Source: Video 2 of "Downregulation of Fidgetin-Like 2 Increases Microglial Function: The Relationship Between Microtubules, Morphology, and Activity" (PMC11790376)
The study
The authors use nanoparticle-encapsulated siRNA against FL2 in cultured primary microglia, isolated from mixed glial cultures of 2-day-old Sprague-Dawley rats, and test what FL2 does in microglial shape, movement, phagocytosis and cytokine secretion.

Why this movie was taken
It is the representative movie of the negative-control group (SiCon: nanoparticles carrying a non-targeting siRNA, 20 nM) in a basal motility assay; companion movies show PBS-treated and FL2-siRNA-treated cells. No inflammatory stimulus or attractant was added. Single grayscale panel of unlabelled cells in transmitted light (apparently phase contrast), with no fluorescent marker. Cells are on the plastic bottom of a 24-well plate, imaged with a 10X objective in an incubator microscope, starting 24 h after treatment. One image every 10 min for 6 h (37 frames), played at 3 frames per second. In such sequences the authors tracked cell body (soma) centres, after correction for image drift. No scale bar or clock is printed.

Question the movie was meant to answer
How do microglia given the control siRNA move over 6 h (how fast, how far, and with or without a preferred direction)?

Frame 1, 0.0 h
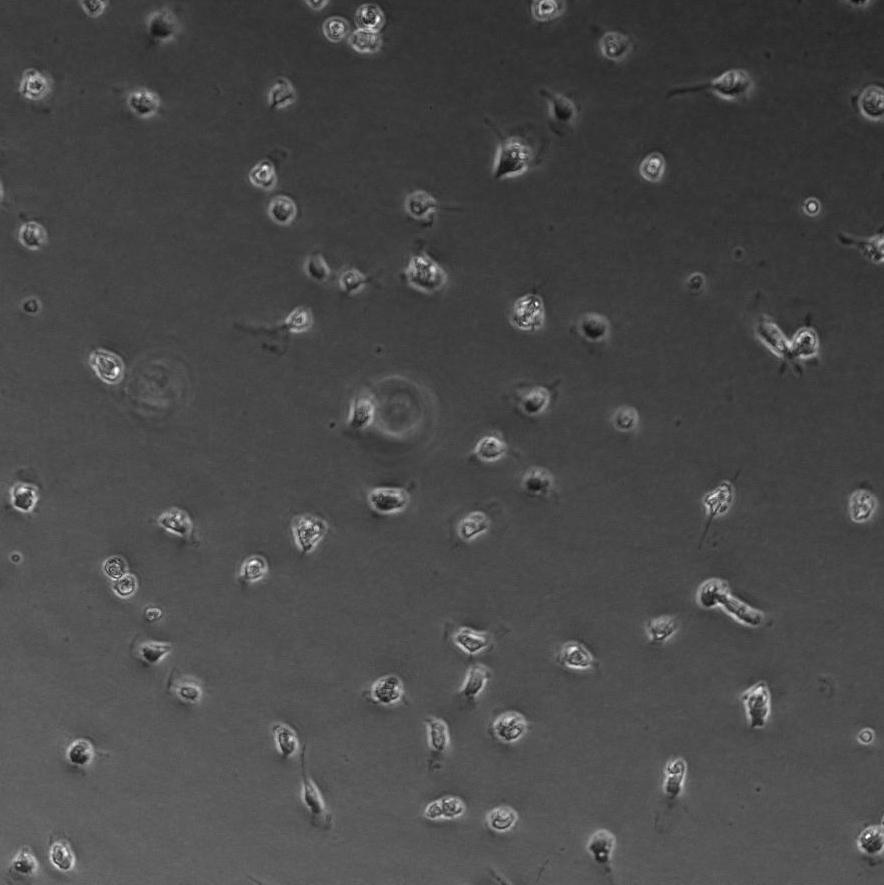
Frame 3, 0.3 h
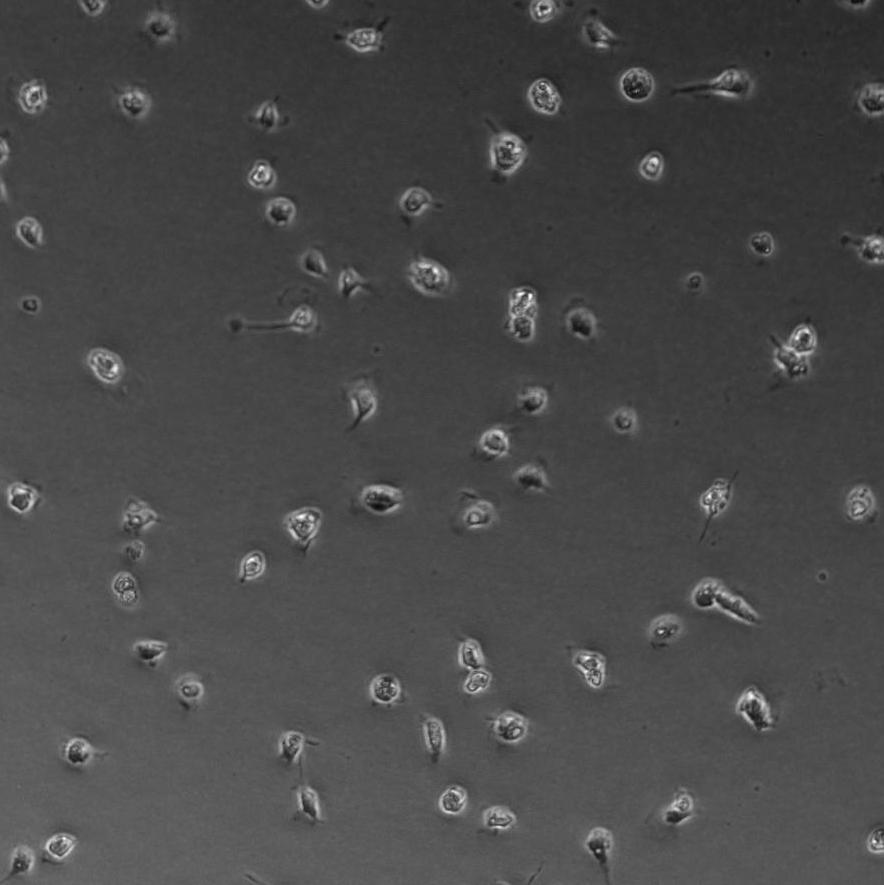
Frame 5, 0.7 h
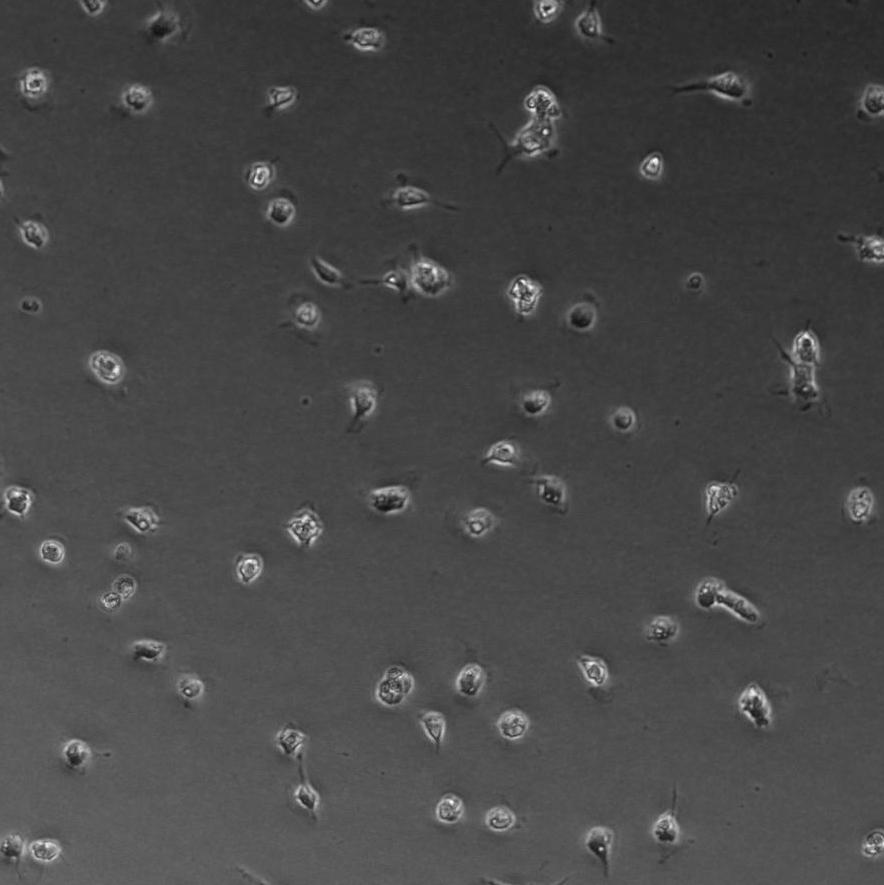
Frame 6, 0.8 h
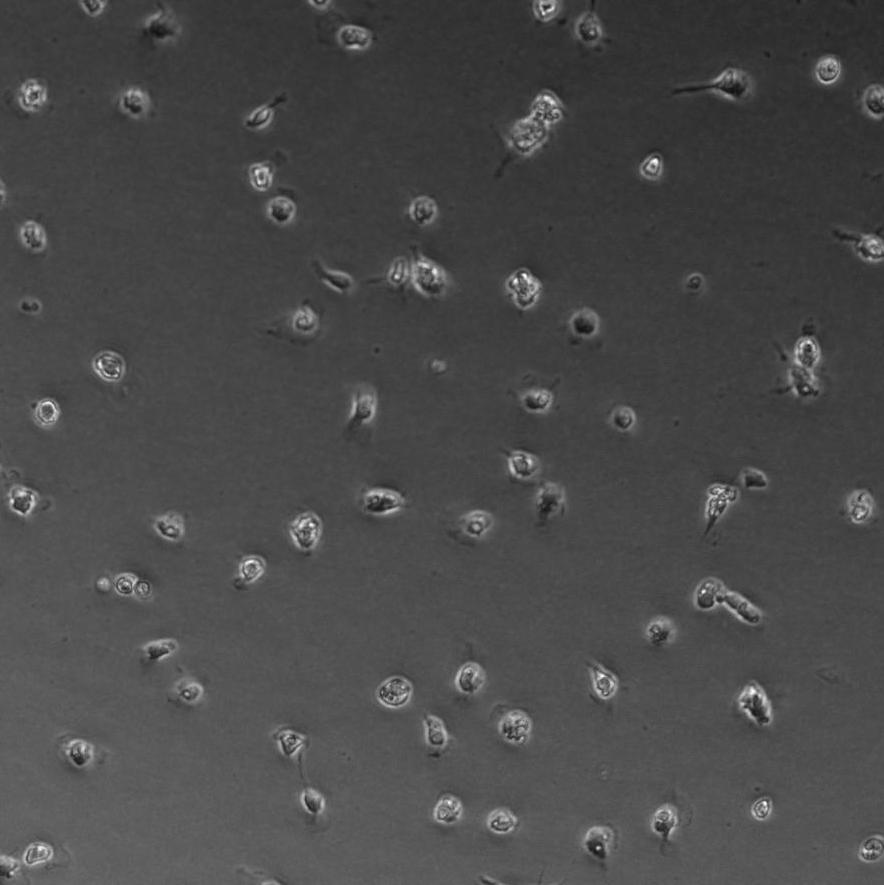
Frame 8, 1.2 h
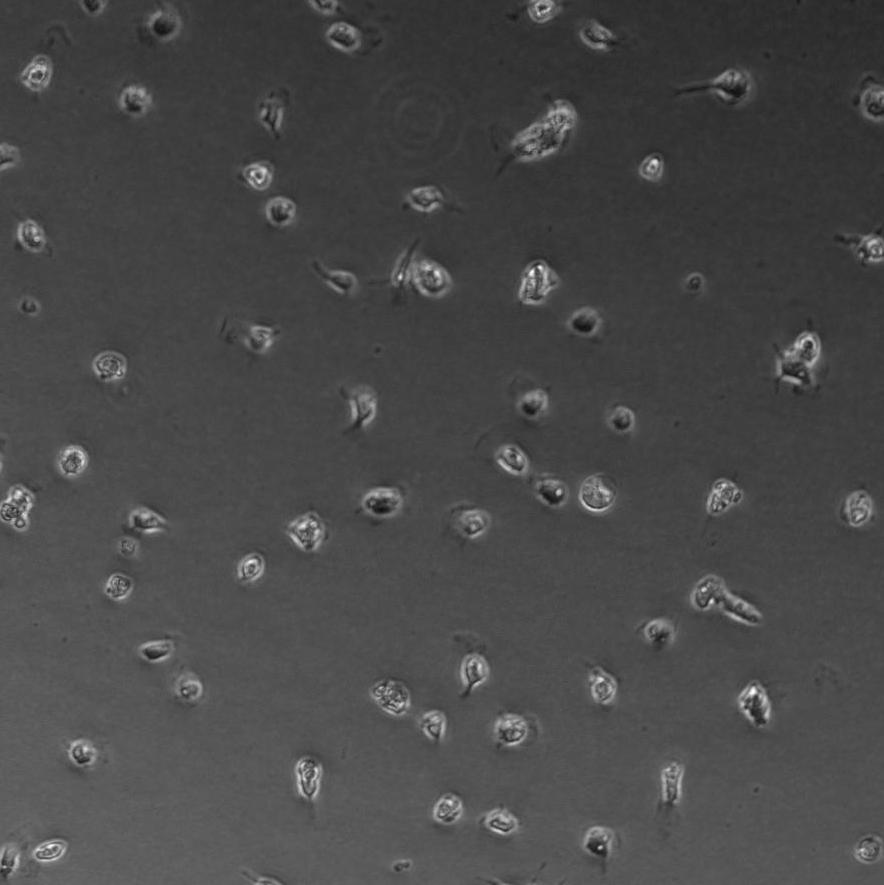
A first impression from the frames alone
Two-stop shuttling also occurs in a third cell, so it may be a regular mode of unguided microglial movement. The notes describe two shuttling cells. A third appears in the sheets. The lower-centre granular cell sits at one place until about 3.3 h, moves obliquely to a stop beside an elongated neighbour by 3.7 h and holds it to 4.5 h. It is back at its first place at 4.7 h and returns to almost the same away-stop at 5.3 h, where it stays to the end. The columnar cell visits its far stop around 0.0, 1.0-1.2, 3.5-3.7 and 4.8-5.2 h. The fan cell visits its far stop around 1.2-1.5, 2.8-3.0 and 5.5-5.8 h. An unbiased walker would rarely return along one axis to the same two endpoints. Inference: retained rear adhesions, a deposited matrix track, or a bistable front-rear switch in an elongated cell could give 'home and away' stops. Brief stops and fast transits would also make mean speed a poor summary for comparing treatments.

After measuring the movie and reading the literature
Some unguided microglia shuttle between two stops
A minority of rat brain immune cells in a dish (16 of 135 tracked), with nothing added to attract them, move their cell body between two resting spots, and in two clear cases a thin arm points at the spot just left.

Three control-siRNA microglia were said to shuttle between two resting places, and this was offered as a regular mode of movement. The shuttling is there; 'regular mode' is not shown. Across three movies 16 of 135 tracked cells are more two-peaked than a confined random walk, and 9 of 135 also stay tighter than a free walk; the tests are post hoc and uncorrected. The median cell hardly leaves its place.

For the named cells drift is at most 5 px and no identity swap was seen. The columnar cell is at its far stop in four separate bouts and the fan cell in three, along narrow axes. The granular cell leaves home twice and returns once, within about 2 px, but its two away stops lie 17 px apart. All three beat the confined-walk test. Against a free walk the columnar and fan cells do (P=0.0008, 0.03) and the granular cell does not (0.20); against a sign-randomised axial walk only the columnar cell does.

Similar cells appear in the PBS movie (6 of 40 pass the screen) and the FL2-siRNA movie (6 of 51), so it does not depend on the control siRNA. One field each cannot compare treatments.

What could hold a cell to two stops? In 2 of the 9 shuttlers checked by eye, both in PBS, a thin process points to the other stop and flips to point back after the soma moves. These two cells made one round trip each. Over 20 screened cells, texture is stronger toward the other stop than opposite it in 15, but only in 3 of 6 with FL2 siRNA, and the named cells score weakly: the columnar cell is almost symmetric and the granular cell goes the other way, beside a neighbour. I therefore hold soma shuttling along an anchored process at about 0.45. Adhesion, pulling force and any front-rear switch are untested; a deposited footprint, neighbours, or selection from ordinary confined movement remain possible.

The paper says all groups move back and forth, and Fig. 5A plots out-and-back spokes; in the text and figure opened it does not analyse stops or processes. The nearest known result is microglia reversing and oscillating between microchannels. Soma movement along processes with reversal is known in Schwann cells, and footprint-driven oscillation on tracks in epithelial cells. What is left is a counted case on an open surface. Path-based velocity may mix commuting in place with migration (inference); many fields would be needed to test that.

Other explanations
1. Ordinary confined random movement that looks two-stop by selection (about 0.25). For: cells chosen post hoc; tests uncorrected; about 80% of all tracks are confined; only 9 of 135 beat both nulls; granular P=0.20. Against: the fan and columnar cells revisit two ends 3-4 times and are more two-peaked than the confined null; visible dumbbell axis in PBS 23 and 19.

2. Self-deposited matrix or footprint attracting the cell back (about 0.15). For: homing within 2 px in the granular cell; known in other cells (PMC8257581). Against: in the two clearest cells a physical process spans the route. Not testable here.

3. Neighbours or debris setting the stops (about 0.1). For: the granular cell's away stop lies next to a neighbour, FL2-siRNA 39 lies beside a cell, PBS 34 overlaps a neighbour in frames 6-8, SiCon 26 lies beside one. Against: the fan cell, columnar cell and PBS 23 have no touching neighbour in most frames.

4. Drift, focus or identity swap as the cause in the named cells (<0.02). In the eleven screened cells not checked by eye, tracking errors remain possible.

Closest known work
NEAREST: PMC3853476 (passages opened). Primary microglia without a chemical gradient in microchannels change direction, move backward, and show 'cell bodies oscillating between two adjacent channels'. Same cell type and spontaneous soma oscillation. Differs: imposed channels. Left as new: two self-chosen stops on an open unpatterned surface, counted (16 of 135), and a process pointing to the vacated stop (clean in 2 cells).

PMC11790376 (source, passages opened): same cells, says back and forth, no stop or process analysis.

PMC3522601 (passages opened): bipolar Schwann cells; nucleus moves from one end of a long process to the newer end; some reverse with the old tail as new front. Same mechanics; other cell; no repeated commuting in the passages read.

PMC8257581 (passages opened): MDCK cells oscillate on patterned tracks through long-lived footprints.

PMC12392504 (abstract only in search, not opened): cells hop between two imposed adhesive squares.

PMC12157537 (passages opened): low-mobility reactive microglia in prion-infected slices 'oscillating between two or three somas'; stops are neurons.

PMC4250916 (passages opened): bipolar microglia migrate toward scratches; no shuttling in passages read.

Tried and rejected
The first tracker lost the granular and columnar cells by splitting large somas; detection was redone. Rejected: that all or most microglia shuttle; that the granular cell's two away stops coincide (17 px apart); that a matched free walk excludes the pattern in every named cell (granular P=0.20); that sign-randomised axial walks exclude it (granular 0.38, fan 0.13). The first process score had no control for elongation and averaged 0.43 for the granular cell and 0.51 for FL2-siRNA 39 (0.5 is chance); an opposite-direction control was added, which 5 of 20 cells failed. Loose-screen cells SiCon 25, 38, 39 and FL2-siRNA 31 did not beat the confined null. PBS 23 and 19, the best process cells, made only one round trip each, and PBS 23 does not beat a free walk (P=0.44). Not done: correction for multiple tests, eye-check of eleven screened cells, process-predicts-move test, treatment comparison. No calibration is printed, so distances stay in pixels.

